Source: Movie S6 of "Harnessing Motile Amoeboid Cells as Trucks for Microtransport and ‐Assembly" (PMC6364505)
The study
The authors mix cells of the social amoeba Dictyostelium discoideum with microscopic particles and film what happens with and without chemical guidance cues. Starved cells express receptors for the chemoattractant cAMP.

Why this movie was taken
It tests a repositionable point source of cAMP. Wild-type AX2 cells, starved for about 3 h, were mixed with agar particles coated with wheat germ agglutinin (up to about 50 µm across) in a glass-bottom Petri dish. The phosphate buffer contains 10 µM BCMCM-caged cAMP, which a focused 366 nm laser uncages locally. The bright spot at upper left is the laser spot; the large dark bodies are presumably the agar particles, and the small grey ones the cells. Single panel, grey-scale transmitted light with no fluorescent marker, 20x magnification, one image every 30 s. Printed clock in hh:mm, from 00:00 to 03:30. Scale bar 250 µm.

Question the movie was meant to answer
How do the cells and the particles behave over time, near the laser spot and farther away, while cAMP is being released there?

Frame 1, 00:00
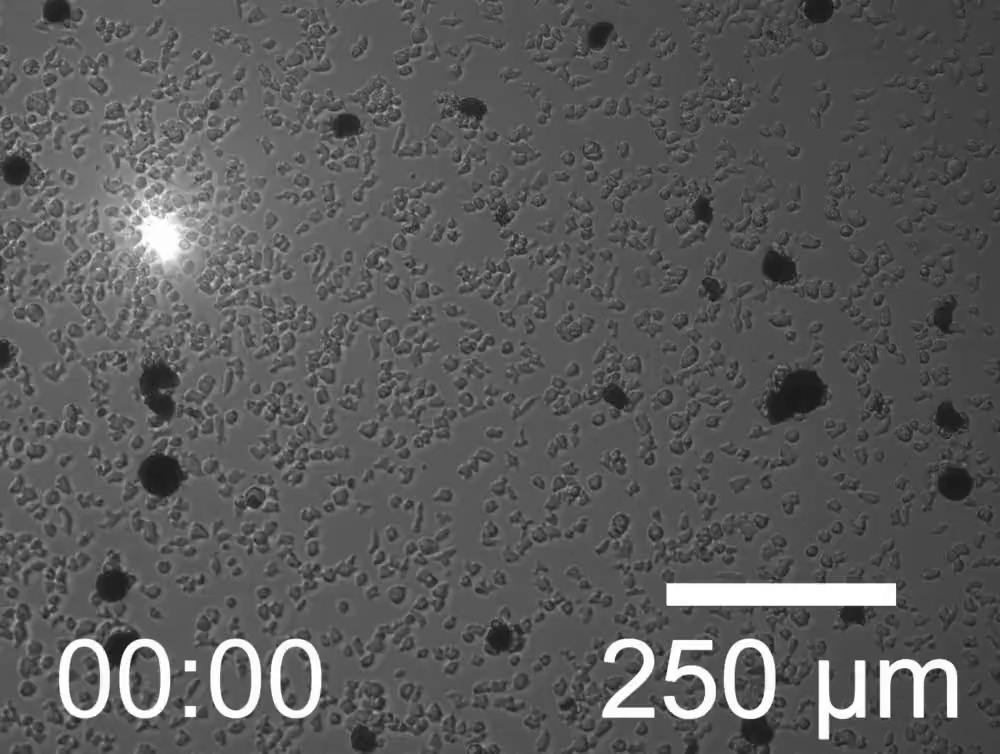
Starved Dictyostelium amoebae are switching from solitary feeding to aggregation, and here they share the dish with agar particles that cannot move themselves. From other work, starvation induces the cAMP receptor cAR1, whose G-protein signalling biases actin polymerization toward the side facing higher cAMP, while myosin II retracts the rear. Stimulated cells also make and secrete cAMP through adenylyl cyclase ACA, relaying the signal outward, and phosphodiesterases degrade it, keeping gradients steep. At about 3 h these cells are probably only partly competent. The caged cAMP should be largely inert until the laser frees it, making an artificial aggregation centre. Wheat germ agglutinin binds sugars on surface glycoproteins, so cells should grip the particles. The test is whether guided cells gather at the source and whether their traction carries particles along.

The population is still dispersed: cells lie singly or in small clumps, many rounded or polygonal and some elongated, with no head-to-tail streams or common orientation. Cells are somewhat denser around the laser spot, which may reflect uneven seeding or attraction before the clock began; one frame cannot decide. Several particles already carry cells on their rims, consistent with lectin-mediated adhesion, and they lie scattered, both near the source and hundreds of micrometres away.

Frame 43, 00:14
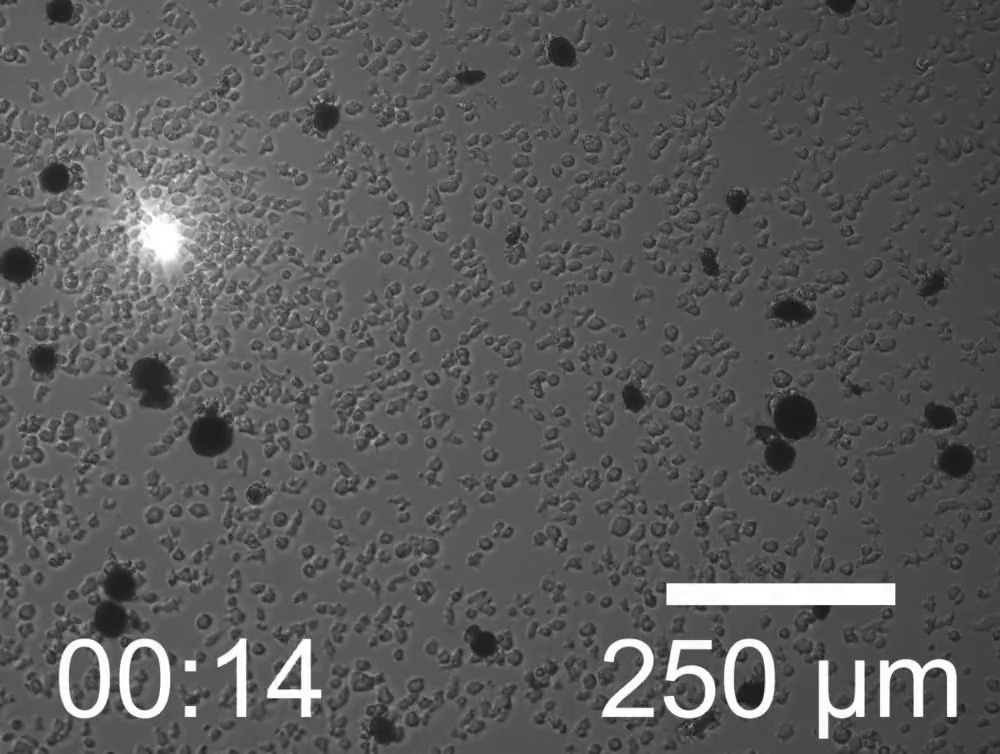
The cells near the cAMP source are already crawling toward it, although the particles they grip still move in separate tugs. Between about 100 and 200 µm from the spot, cell movement averages roughly 1 µm/min inward and converges on the laser rather than elsewhere, and cells crowd around it, so chemotaxis is under way within minutes. They form no streams, and many elsewhere remain rounded without a common orientation, so relay is probably still weak.

The largest particle below the source moved about 40 µm obliquely toward it within roughly two minutes, then slowed to a sideways drift. Such bursts probably occur when traction from the attached cells briefly aligns; opposing pulls would then stall the load. Three nearby particles, two on the left and one on the upper right, also ended closer to the source, the clearest by about 45 µm. Farther away, movements are mixed: one particle at lower left and one at lower right approach by about 30 µm, the former closing up against its neighbour, while several others recede. At right a large and a smaller particle lying together are pulled apart.

Uncoordinated cell forces therefore suffice to move particles; the inward bias of the nearby loads fits the guidance the cells show, but with so few particles, chance remains possible.

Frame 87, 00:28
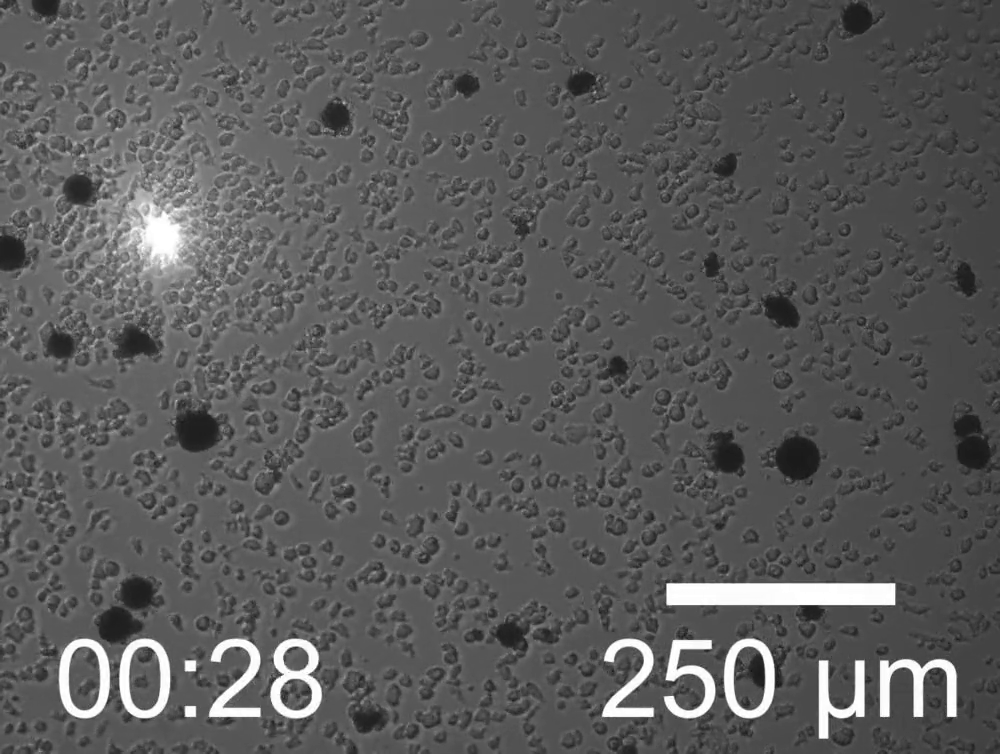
The attached cells near the source are now hauling several loads inward, although the pull is still irregular. Two particles flanking the source on the left each ended roughly 25 µm closer, and the doublet below it advanced about 30 µm, mostly in the last few minutes, compacting into one dark body as its smaller partner was probably drawn against, over or under the larger.

The largest particle nearby shows the competition of forces: it slid away until about 00:24, then was drawn back to finish slightly closer. Cells cluster on its source-facing rim during the return, as expected if cells polarized by cAMP pull while still tethered by lectin. Another particle at the left edge receded slightly, so guidance remains incomplete.

Farther away, attached cells separate the large and small particles at right, which were almost touching at 00:14: the smaller travels about 50 µm toward the source while the larger recedes. At the far right, two particles come together. No streams are visible, so nothing yet indicates organized cAMP relay, and these distant movements probably reflect local traction.

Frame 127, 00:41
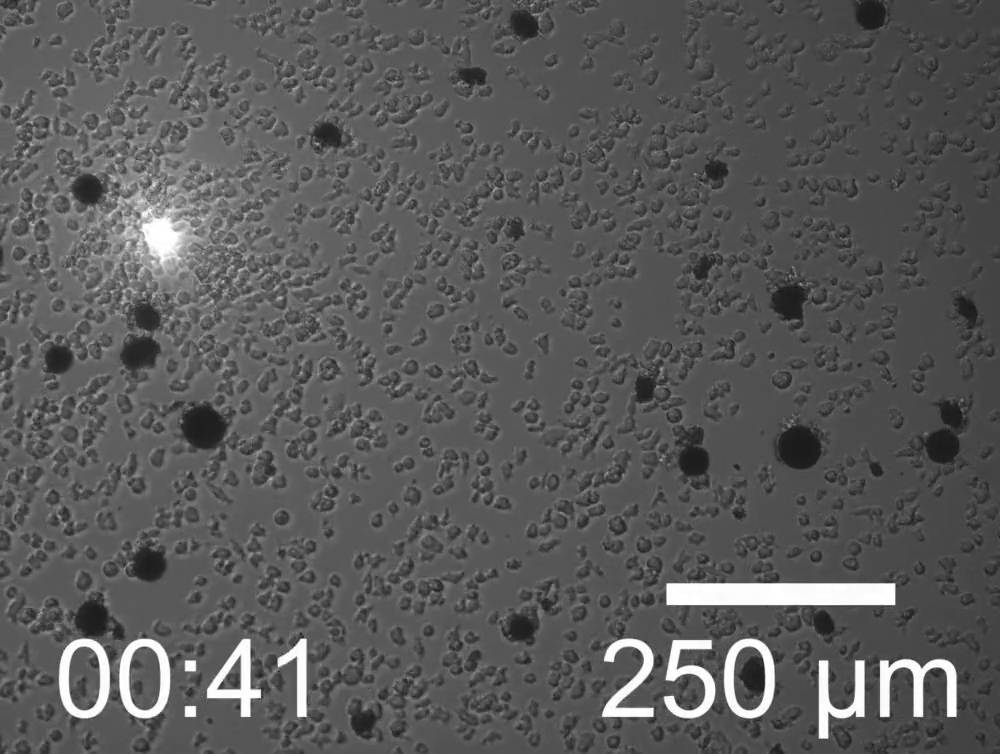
The amoebae still move particles by a shifting tug-of-war, and the bias toward the cAMP source remains weak. Below the source, the compacted pair was temporary: a smaller particle, probably the same partner, emerges on the source-facing side by 00:30 and separates again by 00:41, ending nearer the source while the larger slips back. One particle on the left edges inward, a neighbour recedes and a third leaves the field, so proximity to cAMP does not guarantee capture.

The clearest guided haul is lower left. Cells split a touching pair, then bunch on one particle's source-facing rim and draw it about 30 µm closer, mostly after 00:37; its partner goes sideways. The largest particle nearby barely moves.

Farther away, one particle travels roughly 90 µm obliquely, about 7 µm/min, near typical crawling speed, suggesting little opposition. A few distant loads shift inward, others outward, and cells form no streams, so relay remains unsupported.

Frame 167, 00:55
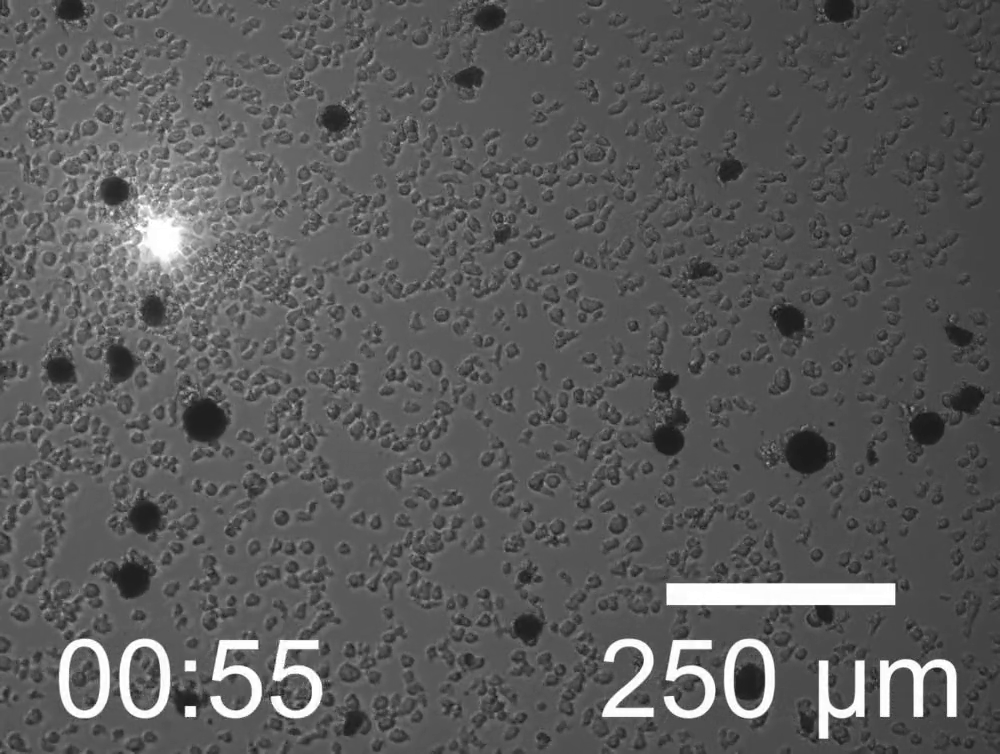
Guided hauling now reaches farther from the source. The two particles at lower left, whose pair split earlier, each finish about 50 µm closer to the cAMP source despite starting more than 300 µm away. Cells gather on the source-facing rim of the leading one, and it advances fairly steadily at 3–5 µm/min after 00:43. The other is pulled mainly sideways before turning inward after about 00:48, so its cell traction probably realigned.

Close to the source, control is less uniform. One particle beside it gains roughly 25 µm. The separation reported at 00:41 did not last: the pair below touches again, then parts after 00:50, its smaller member going inward and its larger partner outward. The largest nearby load gains only a few micrometres despite cells on its source-facing rim, so opposing pulls, drag or adhesion may hold it.

Distant loads still move both ways, and without streams, directional guidance there remains unproven.

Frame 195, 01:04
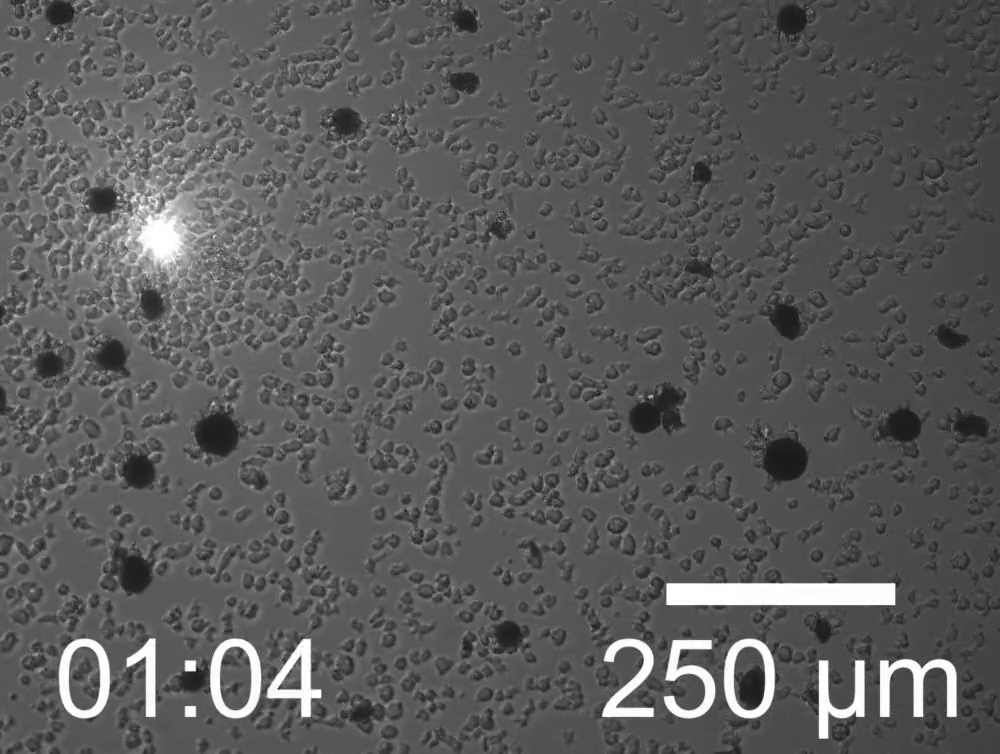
The cells' hauling now splits by distance: near the cAMP source loads gain ground and lose it, while several distant loads shift toward it. At lower left, one particle ringed with cells is drawn about 50 µm inward, with a fast start, a pause and renewed advance after 00:59. Its neighbour moves about 20 µm inward by 00:59, then falls back; another nearer the source does much the same, slipping mainly after 01:02, when the largest nearby load also recedes despite cells on its source-facing rim. Gripping cells therefore do not ratchet a load inward; opposing pulls or slipping contacts probably undo it.

More than 500 µm away, the top-right particle moves about 50 µm sourceward, and several others shift 20–30 µm. Stationary and outward-moving neighbours argue against uniform drift. Maturing cAMP sensitivity could explain this new bias, but without streams, relay remains unproven and chance possible. At right, cells filling the gap between neighbouring particles draw three of them into one cluster by about 01:00, while the touching pair at far right is pulled apart, so local contacts form and break independently of the source.

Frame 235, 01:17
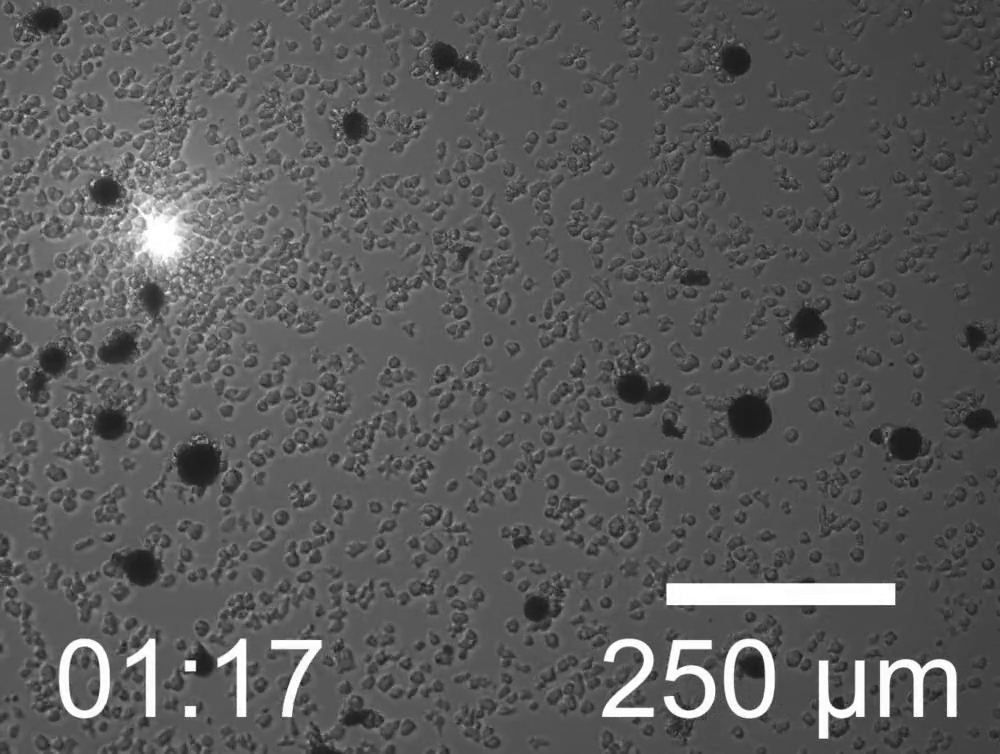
The amoebae are still winning some loads and losing others, but the clearest hauls now run toward the cAMP source even from far off. The top-right particle, over 600 µm away, travels about 70 µm inward at a fairly steady 5–6 µm/min, extending its earlier run, and the large particle at right gains about 50 µm, faster after 01:12. Such persistence suggests sustained alignment of the attached cells. Yet several distant neighbours recede 20–30 µm, so neither drift nor uniform guidance explains the pattern.

Below the source, two adjacent loads diverge: the smaller is drawn steadily inward by about 45 µm, while the largest slips some 25 µm outward, mostly around 01:06–01:08, and stays there despite cells on its source-facing rim. Traction from other sides probably outweighs them.

Cells also rearrange cargo: the right-hand cluster splits into three pieces after 01:12, two particles meet at upper centre, and one from the left edge joins a neighbour. Without streams, relay remains unproven.

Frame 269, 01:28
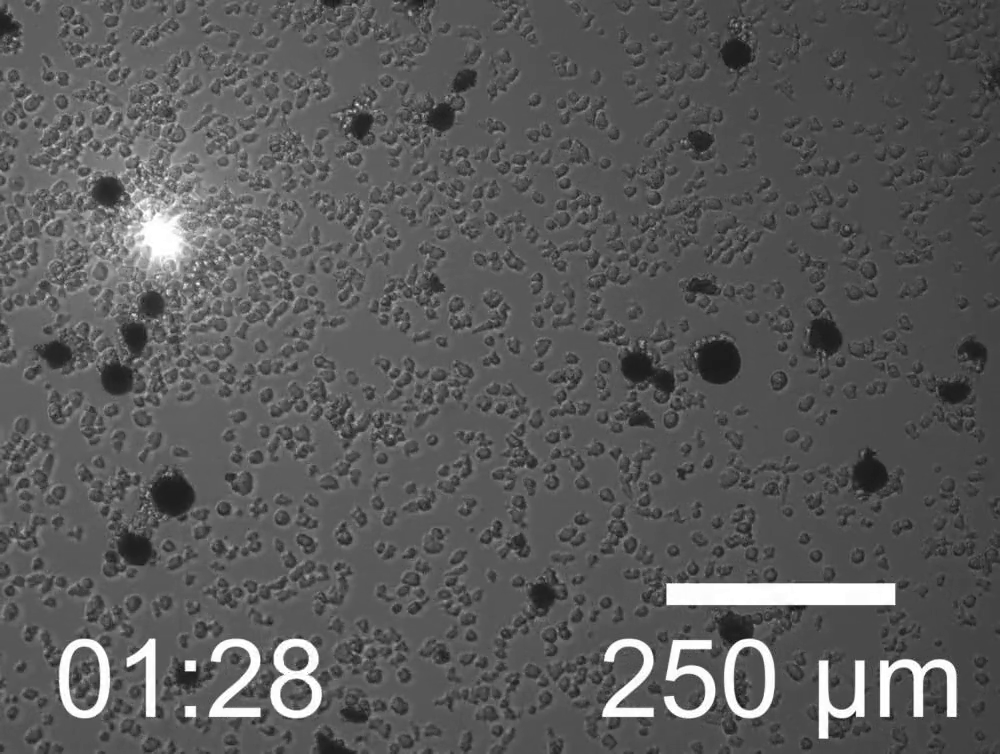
The amoebae now seem to pull loads toward one another as well as toward the cAMP source. The largest nearby particle creeps outward until about 01:24, then is drawn sideways and farther out, ending about 30 µm farther from the source. Its lower neighbour moves about 20 µm inward, and cells fill the narrowing gap between them at 01:28. Those cells are probably gripping both lectin-coated surfaces or each other, so local adhesion and contraction can override guidance, even here.

The particle between this load and the source is still hauled steadily inward by about 50 µm, closing on another load ahead.

Farther away, the large particle at right again gains nearly 50 µm, while the top-right one stalls after its long run and another recedes about 20 µm. At upper centre, cells part the recently joined pair after about 01:23, the larger particle ending about 35 µm nearer the source. Persistent but breakable hauls fit partial alignment of traction; streams are still absent, so relay remains unproven.

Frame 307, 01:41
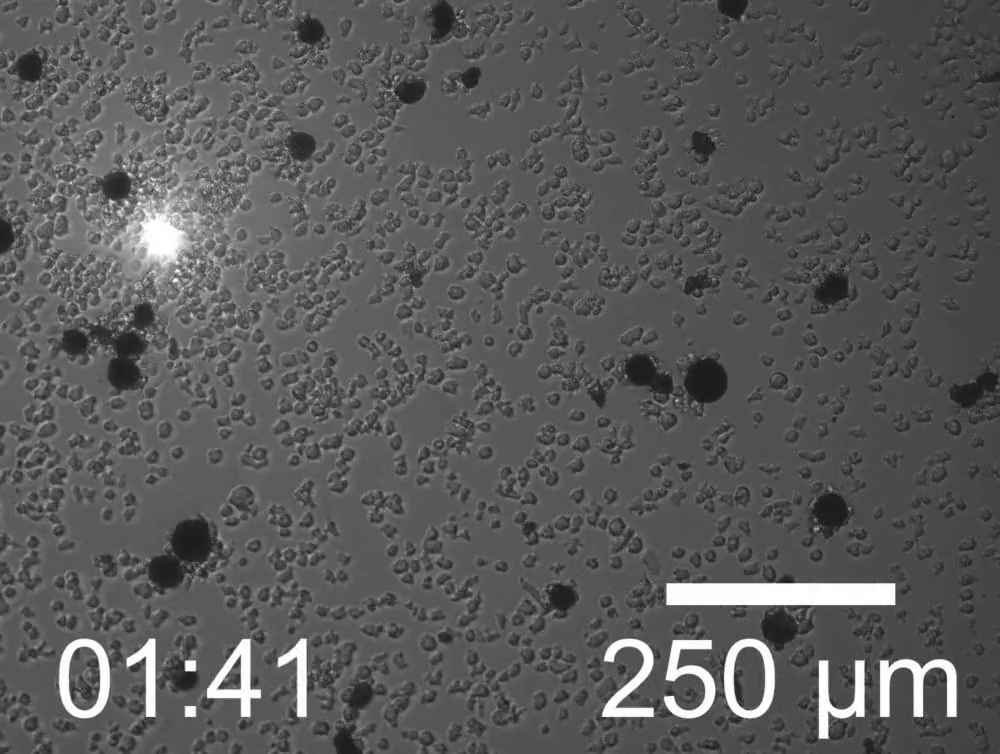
The amoebae's contacts can join loads and carry them against the cAMP bias. At lower left the gap closes by about 01:32, supporting the earlier idea that cells bridged the two particles. The joined pair then travels obliquely away from the source, with cells packed into its leading, right-hand notch; overall the larger particle recedes about 50 µm and its partner about 25 µm. Those cells probably do the towing, perhaps held by adhesion to one another as well as by lectin.

Elsewhere guidance looks stronger. One particle at upper centre advances about 65 µm in steps, mostly after 01:32, and two near the upper edge gain about 40 µm from different directions, arguing against drift. Just below the source, the left load splits and its larger piece moves about 25 µm inward, while the leading load slips back, so the group compacts rather than reaching the source.

Far away, motion stays mixed: one particle gains about 25 µm, another recedes about 40 µm, and the largest at right nearly stalls. No streams are visible, so relay remains unproven.

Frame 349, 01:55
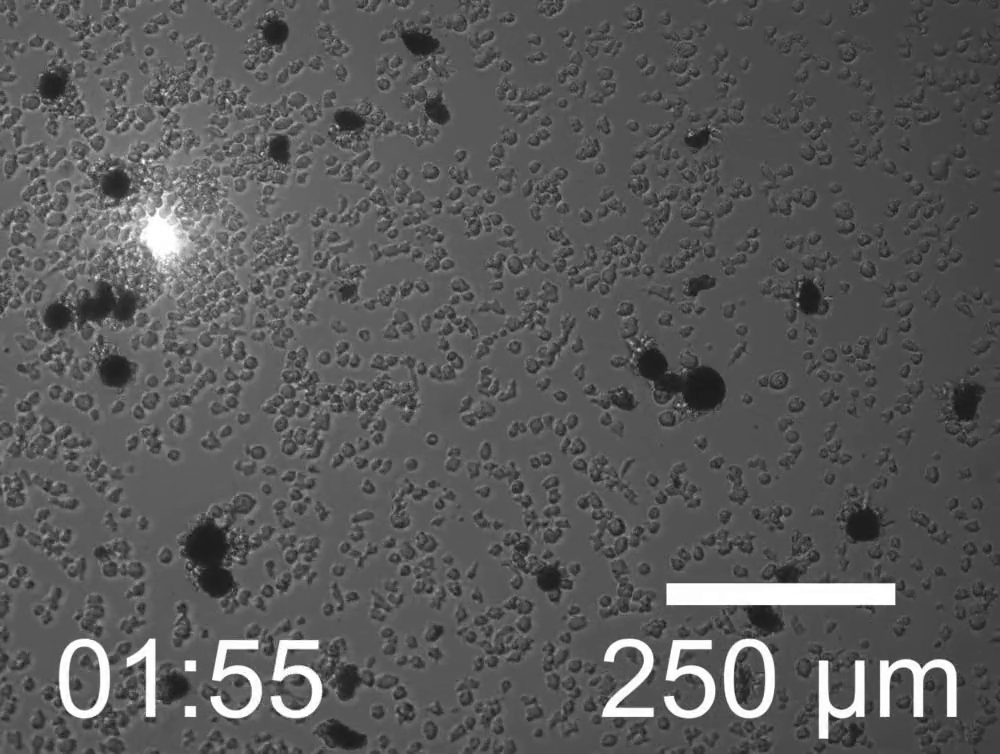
The cells give their most coherent guided haul so far above the cAMP source. Six particles there all end about 20–75 µm closer; the one at upper left is drawn rightward while the others go left, and a load below the source moves up, so convergence fits chemotaxis better than drift. The fastest covers about 60 µm by 01:45, roughly 13 µm/min, then slows; its neighbour advances steadily. Aligned traction from more responsive cells probably explains this.

Next to the source, recruitment does not guarantee arrival: three loads compact into a row with a smaller piece, still 75 µm or more away, and one above it barely moves. The lowest load breaks free by 01:48 and slips outward; it returns after 01:52 with cells on its source-facing rim.

At lower left, the bridged partner swings about 40 µm around the larger particle after 01:52, so their adhesive contact can pivot. Far off, one load advances late while another recedes about 40 µm. Without streams, relay remains unproven.

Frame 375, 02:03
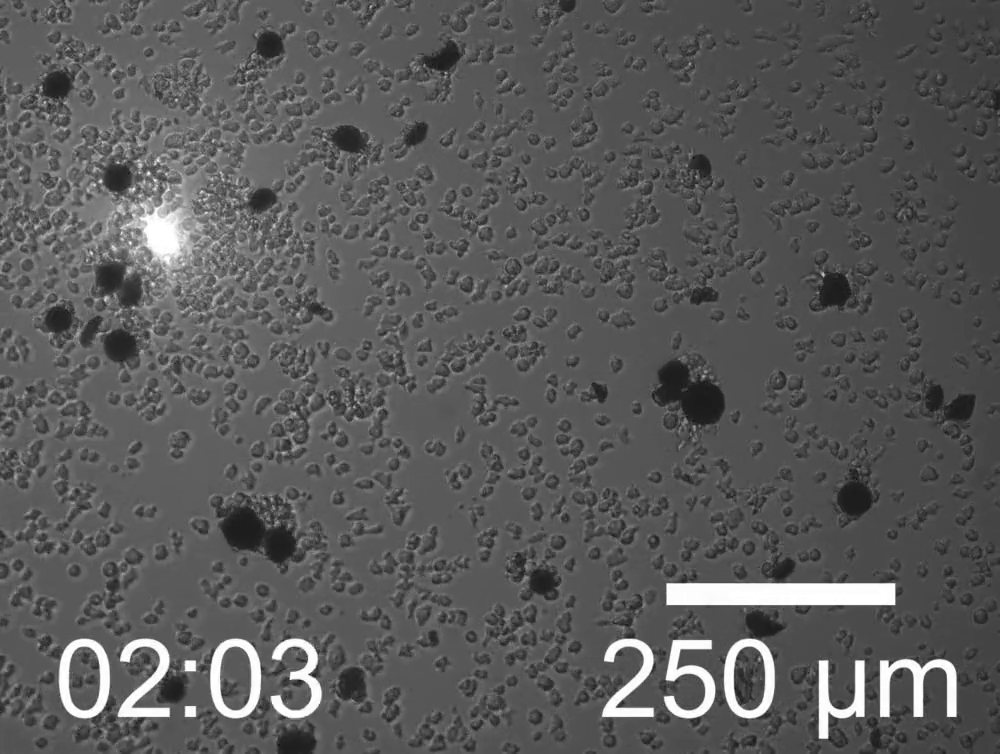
The cells continue to concentrate loads around the cAMP source. Four just below or to its upper right end about 15–40 µm closer; the one at upper right starts slowly, then approaches steadily after 01:57. They come from nearly opposite sides, which supports guided traction. Yet the row below breaks up, its smaller piece falling outward as two loads advance, so inward pull can also shear cargo apart. The load above the source stays put.

At lower left, the bridged partner keeps swinging until about 01:57, bringing both loads alongside a dense clump of cells on the source-facing side. The pair then travels mainly sideways, gaining only 10–20 µm. Those cells probably pull both loads through lectin contacts, but not all toward the source.

Far away, some loads approach while one at right recedes about 25 µm, and the large cluster compacts as its smaller particle moves outward. Guidance there remains mixed; without streams, relay is unproven.

